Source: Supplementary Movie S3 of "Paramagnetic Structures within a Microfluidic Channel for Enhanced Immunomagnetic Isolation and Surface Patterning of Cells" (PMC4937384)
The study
The authors mould thin stripes of cobalt ferrite nanoparticles onto the glass wall of a microfluidic channel, place a permanent NdFeB magnet outside on the 1 mm glass slide, and test how the stripes and the magnet position affect cells carrying magnetic beads.

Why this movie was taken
It is the comparison channel, with no magnetic stripes. RAW 264.7 cells (mouse macrophage line) were bound to 4.5 µm magnetic beads through an anti-CD11b antibody and pumped through in PBS with 7% dextran, added to limit settling. Green is calcein-AM, a dye loaded into the cells; the beads are not labelled with a colour. Single panel, fluorescence microscope, probably the 2X objective. The channel walls are not marked. Channels in the related experiments were 100 µm deep and 2.4 mm wide; the width here, the exact magnet position, flow speed, frame interval and scale are not stated for this movie.

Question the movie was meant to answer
How do bead-labelled cells move and become distributed over time in a channel without magnetic stripes?

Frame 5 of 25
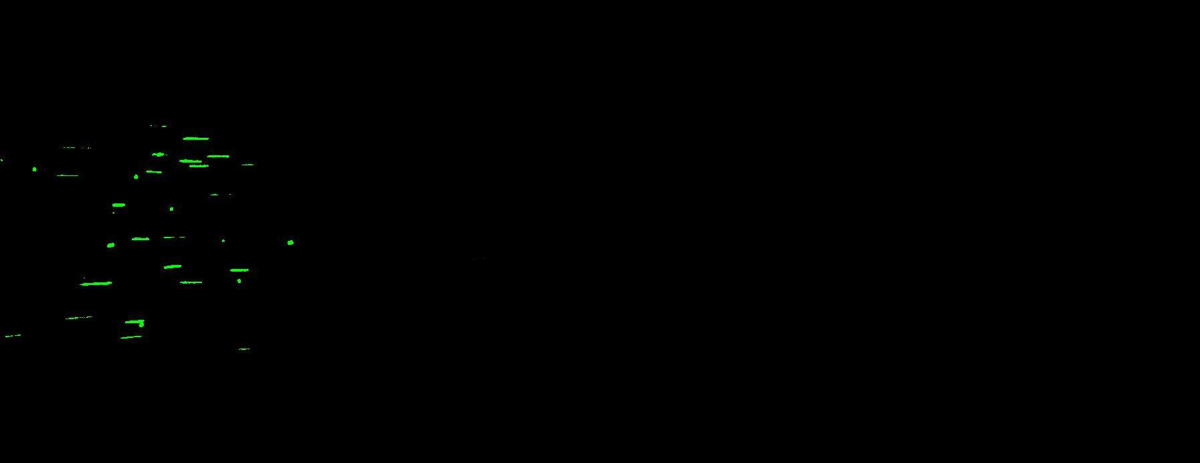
These are RAW 264.7 macrophages carried as passive cargo, with magnetic beads attached to CD11b, the αM integrin subunit on their surface. Calcein-AM becomes fluorescent when esterases inside a cell cleave it, and an intact membrane retains the product, so the signal reports mainly viable cells and says nothing directly about bead load. Each cell is moved by drag along the channel, by gravity (partly offset by dextran) and by a magnetic pull that rises with bead number and local field gradient. Without ferrite stripes to create steep gradients at the wall, only the external magnet pulls, so this comparison asks where it alone slows or collects cells.

The suspension has just arrived: until frame 4 the field held only one labelled cell, and the front has since advanced by nearly a tenth of the visible length, which identifies the upstream end. Most cells are in transit, smeared by motion during the exposure into nearly parallel streaks, as expected in laminar flow. Their unequal lengths suggest different speeds, probably because cells near a wall travel in slower fluid than those at mid-depth. The lone early cell, still at the front, has only crept forward since frame 2 while others rush up behind it, so it is probably close to a wall, as may be a few compact cells among the streaks. This cannot separate magnetic capture from settling or adhesion, and no dense accumulation has formed yet.

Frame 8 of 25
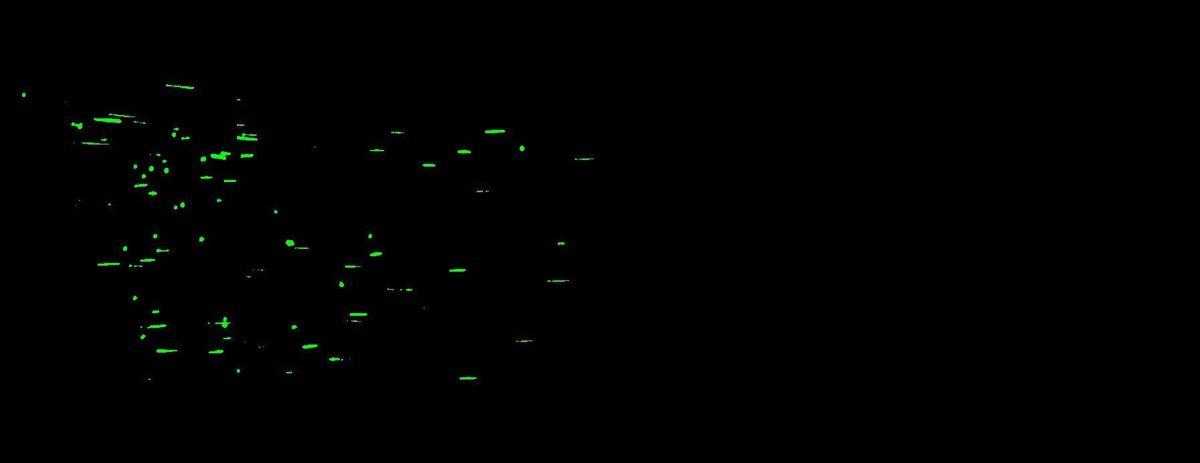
The cell suspension is now dividing into cells that travel on and cells held back. The leading travellers have advanced by roughly equal steps to about mid-field, as expected of cells carried in steady flow, so the empty region beyond is simply fluid they have not reached.

Behind them, the number of stopped macrophages has grown. Several have kept the same position for two or more frames, one since the previous note, while neighbours streak past, and at least one is creeping downstream. Most cluster loosely in a broad upstream zone, with no line or dense band, but stopping is not confined there: one isolated cell was already at mid-field, ahead of the front, in frame 6, kept its place in frame 7 and has now only edged forward. Probably the external magnet draws bead-laden cells to a wall, where drag weakens and friction or adhesion holds them; settling could also contribute. Travellers beyond this zone tend to leave shorter streaks, perhaps because they have drifted into slower fluid near a wall. Many still pass, plausibly those with fewer beads or farther from that wall, though bead load is not visible.

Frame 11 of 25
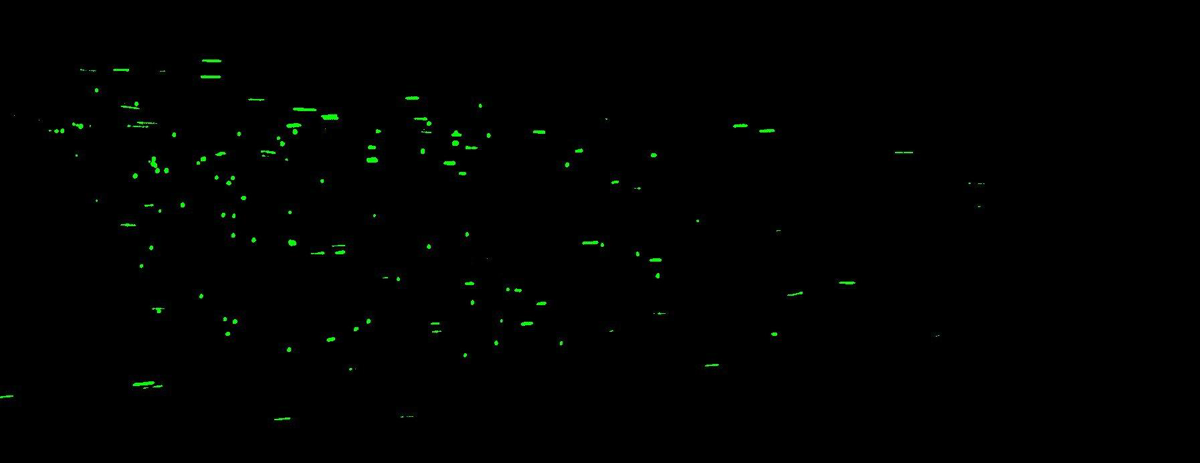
Macrophages are now being slowed and held along a much longer stretch of channel, so retention extends from the upstream zone to past mid-field, scattered and without a band. Several travellers in the leading group cover less distance in each step, while a faint one at the front and newcomers near the entry keep nearly full speed. A general drop in flow therefore cannot explain the slowing. Individual cells are probably moving across depth into slower fluid near a wall, pulled by the magnet, by gravity or by both; this supports the earlier guess.

In the upstream zone, one cell went from streaking to a near halt, while many held cells kept exactly the same position and another crept downstream, so the hold varies in strength. Newcomers have also lodged beside two stationary cells, forming a small clump. Physical obstruction or attraction between magnetised beads could explain this. Other cells still pass freely, extending the spread downstream.

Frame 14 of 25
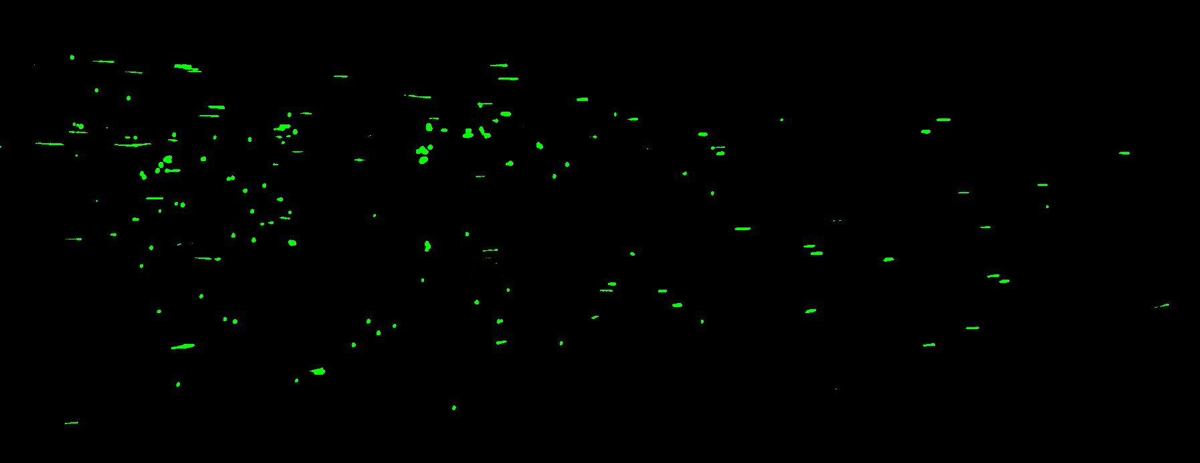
Held macrophages are now acting as sites where passing cells stop. Near mid-channel, one isolated cell stayed fixed while travellers arrived and lodged against it, leaving a compact group. A larger cluster formed around another held cell, partly from a bulky aggregate that drifted in slowly. Contact or crowding could stop them, and so could magnetised beads attracting one another; the beads cannot be seen, so these remain guesses. Many single cells did not move.

The leading cells have nearly reached the downstream end, but with shrinking steps, including the faint leader that was still fast earlier. Two neighbours that had kept pace also separated: one slowed and was overtaken by the other. Cells entering upstream still advance at steady full speed, so the flow has not dropped. This strengthens the idea that cells drift toward a wall as they travel, though magnetic pull and settling remain inseparable. The overall distribution is still broad and patchy, without a band.

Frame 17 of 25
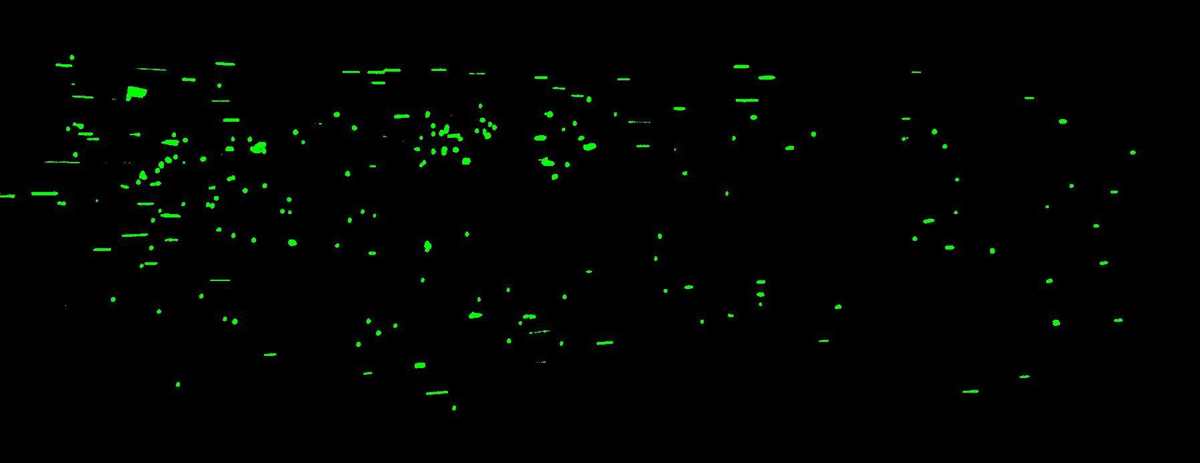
Macrophages are now completing the slide from free transport to arrest at the far downstream end too, so retention spans nearly the whole visible channel. Among the leading cells, several take progressively shorter steps and shrink from streaks to dots, and a few stop completely and hold position; one left the field first. Meanwhile a pair near one side of the channel passes mid-field in long, even steps, so the flow has not dropped. Gradual braking suits drift across depth into slower fluid, then wall contact, but gentle magnetic pull and settling would both produce it.

The two groups noted earlier now behave differently. The larger cluster has opened into a looser patch of mostly separate cells as newcomers joined, so its cells were not all firmly bound. The compact group near mid-channel has kept its shape and place, so its cells share a firmer hold on the wall, on each other or on both. A patch slightly downstream of the loosened one has grown, with some members creeping beside fixed cells. Upstream, arriving cells merged with a slow one, and the aggregate kept moving past held neighbours. Bead-to-bead attraction may help hold it together. Accumulation remains scattered and patchy.

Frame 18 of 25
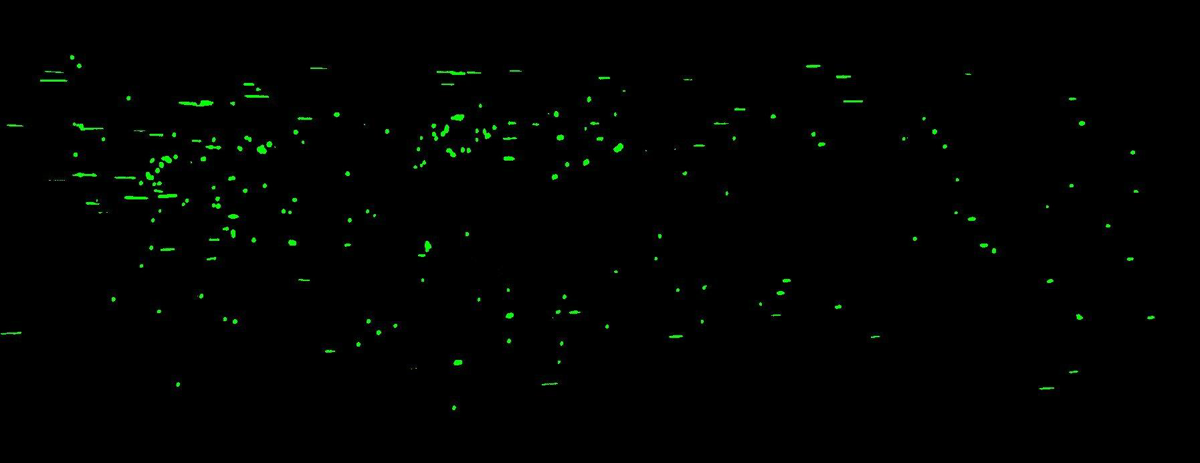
The patches behave as places of delayed passage as much as capture. In the patch just beyond mid-channel, some macrophages stay fixed while others, including a bulky clump, slide slowly downstream. In the upstream chain several cells hold exactly, one clump creeps, and newly arrived cells now sit beside them. Grip therefore varies from cell to cell, probably with bead load, wall contact and neighbours, none of which can be seen.

Toward the downstream end, most cells across the middle of the channel are stopped or advance in short steps, while several near either side still take longer ones. Slower fluid beside the side walls would predict the opposite, so those walls are not the main brake. The magnet may pull harder along the middle, but the faster cells may simply have entered later and had less time to settle or be drawn to the wall. Upstream cells still move fast, so flow continues, and no band has formed.

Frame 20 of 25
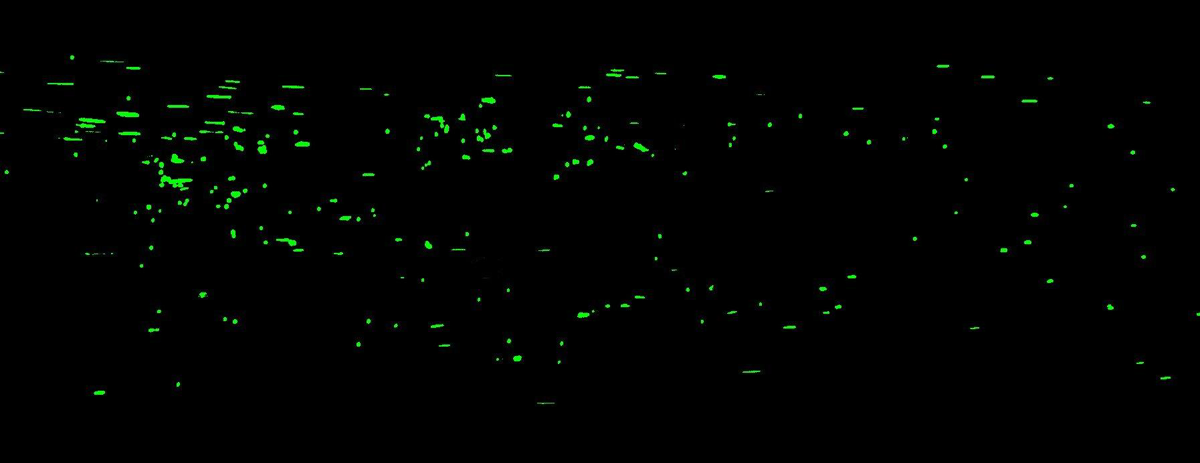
Arrest turns out to be reversible: some held macrophages go back into motion. Near the downstream end, several cells that kept the same position for one step slid forward in the next, while close neighbours stayed fixed and one moving cell stopped. A general surge in flow is therefore unlikely. Drag probably overcomes a weak grip now and then, in cells with few beads or poor wall contact. Others stay in place, and a few leave or are about to leave the field, so stopping here is often stop-and-go, not permanent capture.

Upstream, a fresh, dense group of cells streams in along one side, while far fewer enter along the other. Uneven supply could therefore explain part of the patchiness, apart from any magnetic pull. Some newcomers collect against the upstream chain, and an elongated clump overlaps it; its streaked outline suggests it is still moving and not yet part of the chain. The mid-channel patches persist, with the bulky clump still creeping out. The distribution remains broad, without a band.

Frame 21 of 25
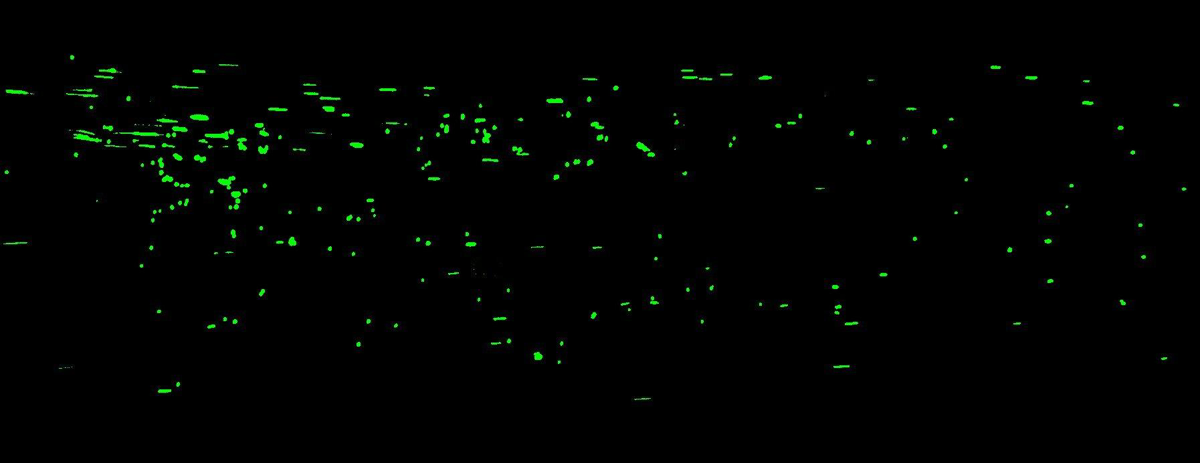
Passing macrophages can run through a held group without dislodging most of it. The elongated clump that overlapped the upstream chain has cleared it, leaving a string of single held cells largely where they were. A similar elongated clump now sits against the next group downstream, probably the same one, a short step on. Individual wall grip, rather than bonds to neighbours, probably holds the chain cells, while crowding or bead attraction may be slowing the larger clump next door.

Just beyond mid-channel, the bulky clump that had been creeping out of its patch has almost stopped, so moving aggregates, too, can come to rest alone. Near the downstream end, several cells advance by short steps beside others that stay fixed, whereas cells toward either side still take longer ones, so the earlier contrast persists. Newcomers still enter mainly along one side, thickening the upstream zone there. This uneven supply and patchy, leaky retention again produce no band.

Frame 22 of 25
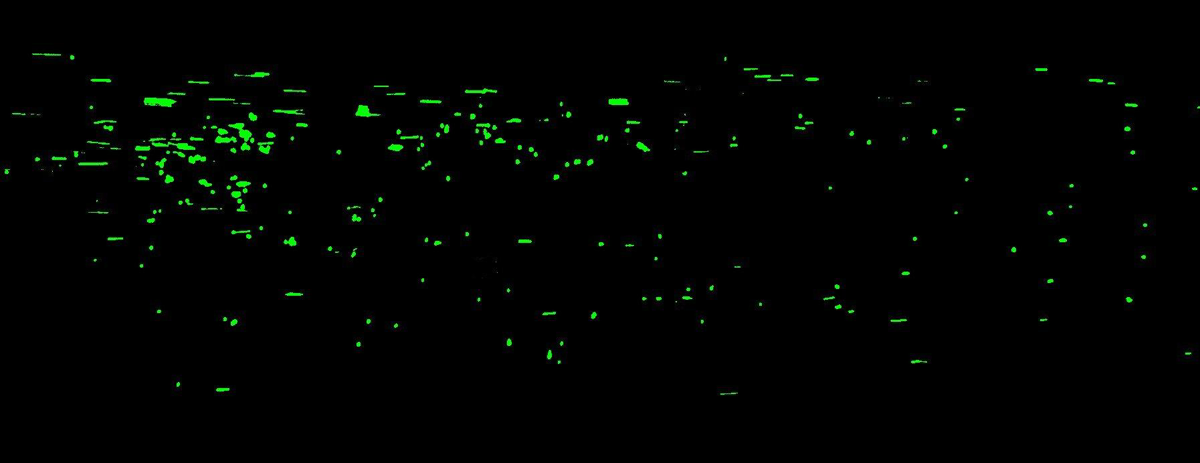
Supply is outpacing clearance upstream: macrophages arriving along the heavily fed side have slowed into the retention zone, enlarging the group around cells that kept their positions. Retention is still leaky. The elongated clump that seemed lodged against the next group has slid a short way past its fixed members; it is creeping, probably dragged along the wall without bonding firmly to neighbours.

Cells also exchange between states. One slow cell has come to rest against a held clump, while what looked like a two-cell pair has apparently separated, one staying put. Nearer the less crowded side, a compact pair that had kept its place has broken up: one cell leaves a streak that starts from a bright spot at the old position, as if it let go during the exposure, and its partner has shifted a short way and is a compact dot again. Contact between two cells therefore need not outlast the pull of drag.

Near the downstream end, most mid-channel cells stay fixed or edge forward, while cells toward both sides still take long steps. Magnetic pull and settling remain inseparable, and cells still form broad, uneven patches rather than a band.

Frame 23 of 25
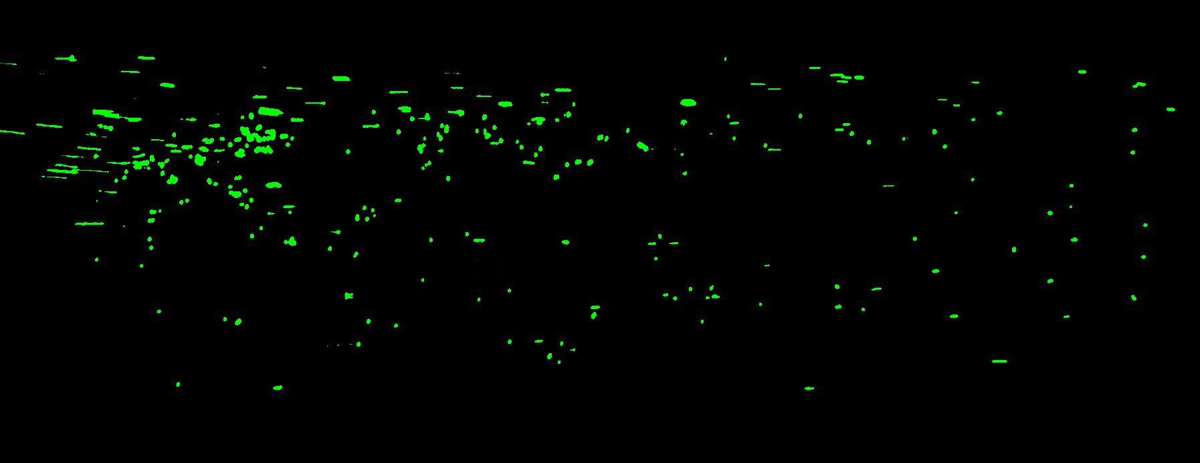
The entry stretch still both stores and transmits macrophages. A fresh, fast batch enters along the heavily fed side, and a bulky streaking clump there has crossed much of the upstream zone in one step, past cells that barely moved. From the lower part of that zone the elongated clump that had been creeping past its fixed neighbours has now slid clear of them downstream, so contact with held cells slowed this aggregate at most, without trapping it.

On the heavily fed side, large clumps take their longest steps near the entry and shorter ones past mid-channel, and single travellers near the exit take shorter ones still. That fits progressive drift toward a wall. On the sparse side, two isolated cells beyond mid-channel still advance further than one near the entry, so distance alone does not set speed; probably each cell's depth, and perhaps bead load, matters more.

Here an apparent pair also separated, one cell staying and the other moving on, unless they had merely overlapped. Most downstream mid-channel cells kept their places, and still no band has formed.

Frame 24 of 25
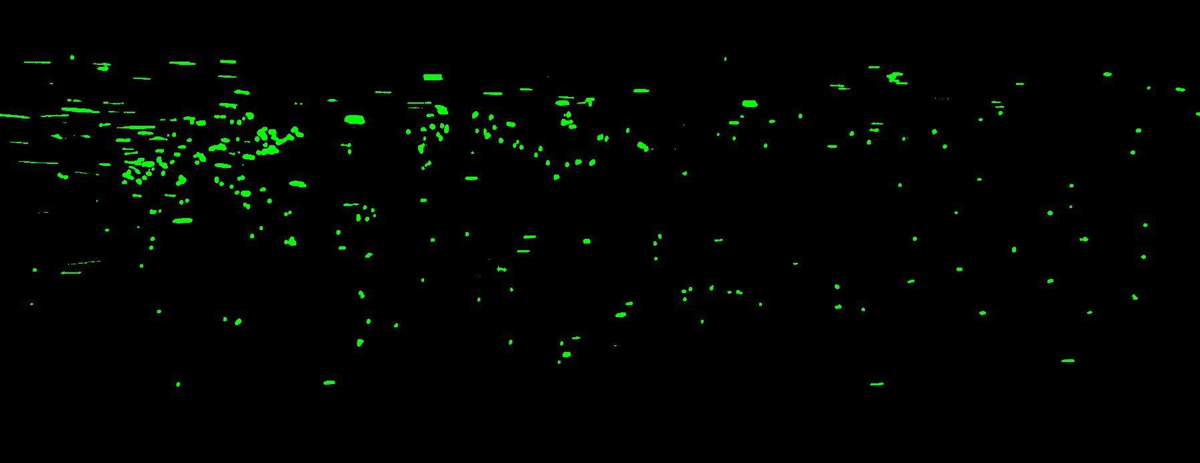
The held macrophages are still exchanging with the traffic passing over them, and one capture site seems to have turned over. Toward the sparse side of the upstream zone, one compact cell in a short row is gone, while its neighbours kept their places. A streaking cell from upstream on nearly the same line is now just past that spot and looks bulkier. A collision or bead attraction may have carried the held cell off, though it could have slipped free alone.

The chain upstream has taken in more newcomers, which slow around cells that did not move. A few cells also enter on the sparse side, so supply there is low but not cut off. On that side, an upstream cell again takes a shorter step than one far ahead on almost the same line. Distance from the side wall therefore cannot explain the difference, which favours depth or bead load.

Downstream, fixed and creeping cells remain intermixed. Retention is still partial and patchy, with no band.

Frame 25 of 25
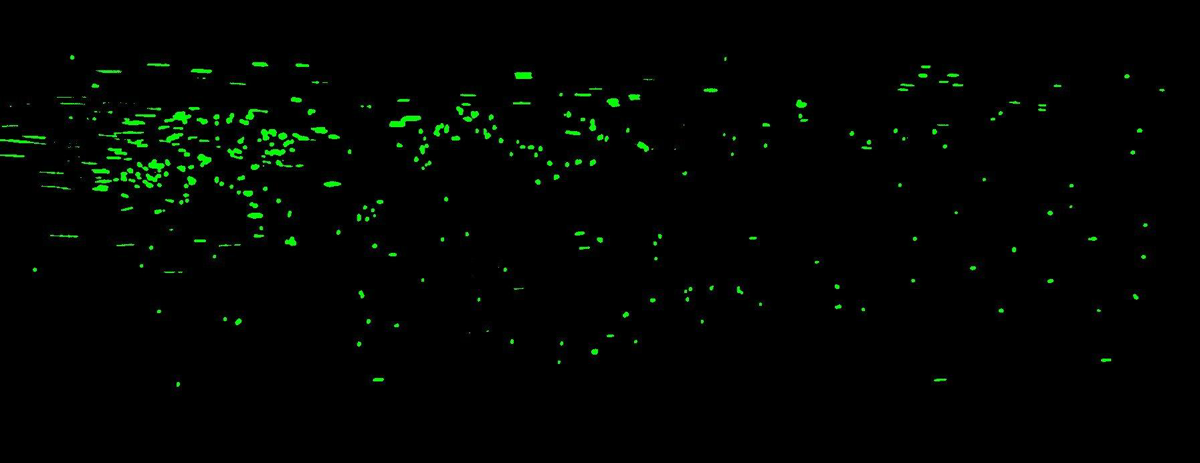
The channel ends the movie still filling, because macrophages enter the upstream zone faster than it releases them. A new batch has crowded around cells that kept their places on the heavily fed side, and streaking cells now also enter nearer mid-channel. The pattern is therefore not a steady state, and upstream crowding reflects supply as well as retention.

The dense part of the upstream chain has opened into more separate cells, with some material just downstream, so much of it was probably overlapping or loosely held. A bulky clump has moved on to the mid-channel patch, and a creeping cell farther downstream seems to have reached its fixed neighbour. Near the exit, most mid-channel cells held while several edged forward.

Without stripes, then, cells become held one by one or in leaky groups along the channel, with no sharp band. The external magnet probably contributes, but without a no-magnet control its pull cannot be separated from settling or adhesion.

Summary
RAW 264.7 macrophages ride as passive, calcein-retaining and so mainly viable cargo, balanced among drag, gravity, magnetic pull on CD11b-bound beads and wall contact. One slow cell preceded the suspension, which entered at frame 4. At frame 5 cells occupied only the upstream end, mostly streaking. By frame 8 leading cells had reached mid-field while others stayed behind. Between frames 11 and 17 travellers slowed progressively and some stopped, extending retention to the downstream end. Fast newcomers, present throughout, rule out a general loss of flow, so the slowing cells were probably drifting into slower fluid near a wall. By frame 14 groups had formed around held cells. From frame 17 to 24 many proved leaky: clumps crept past fixed neighbours and some stopped cells moved again, although one compact group kept its place and a creeping bulky clump came to rest by frame 21. Some isolated cells kept their positions from frames 9 to 11 until frame 25. From about frame 10 new cells entered mainly along one side, so by frame 25 the upstream zone was crowded and still filling. Real times are unknown because the frame interval is not given.

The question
Without stripes, bead-labelled macrophages advance along nearly parallel paths that bend slightly toward the middle of the channel, and many slow and stop at scattered positions along it. They form a broad, patchy distribution, densest upstream on the heavily supplied side, with no sharp band. Frames 5 and 8 show transport and first retention, 14 and 17 its spread, 20 to 24 its leakiness, and 25 the final pattern. The companion movies with stripes look different: with the magnet over the whole structure, about nine tenths of the labelled cell signal ends in the entry stretch, at the upstream ends of the stripes; with it over half, cells are held over the upstream half and also build dense clumps between the stripes near the far end. The movie answers how cells move and distribute clearly in outline, but why only partly: bead load, depth and magnet position are unseen, there is no no-magnet control, and the distribution was still changing at the end. The comparison with the striped channels is only qualitative, since flow and cell supply may differ.

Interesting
First, arrest is stop-and-go for some cells, while isolated neighbours hold to the end. Grip may vary with bead number or integrin-mediated adhesion; anti-CD11b beads could alter the latter. I am confident of the variation, not its cause. Imaging beads, comparing magnet on and off, and using a non-adhesive coating or fixed cells would test it.

Second, held cells gather newcomers (frame 14), yet clumps also slide past them (frames 22 and 23), and a compact pair breaks up (frame 22). Weak bead-to-bead attraction or crowding could explain both gathering and release. I am moderately sure that stopping is local, but unsure of attraction. Repeating with bead-free cells and at lower cell density would separate these.

Third, near the exit, mid-channel cells hold while those toward the sides travel farther (frames 18 to 22). The first mid-channel cells had crossed much the same downstream stretch in steps as long as those the side cells take later, so time since entry probably explains part of it. Travelling cells on both sides also drift toward the middle, by roughly 2 to 4% of the distance they advance, while held cells do not shift. Settling would not obviously do this; a sideways magnetic pull could, but so could converging streamlines. I am fairly sure of the contrast and the drift, unsure of the causes. Moving the magnet sideways, repeating without it, and tracking cells by depth and entry time would test them.

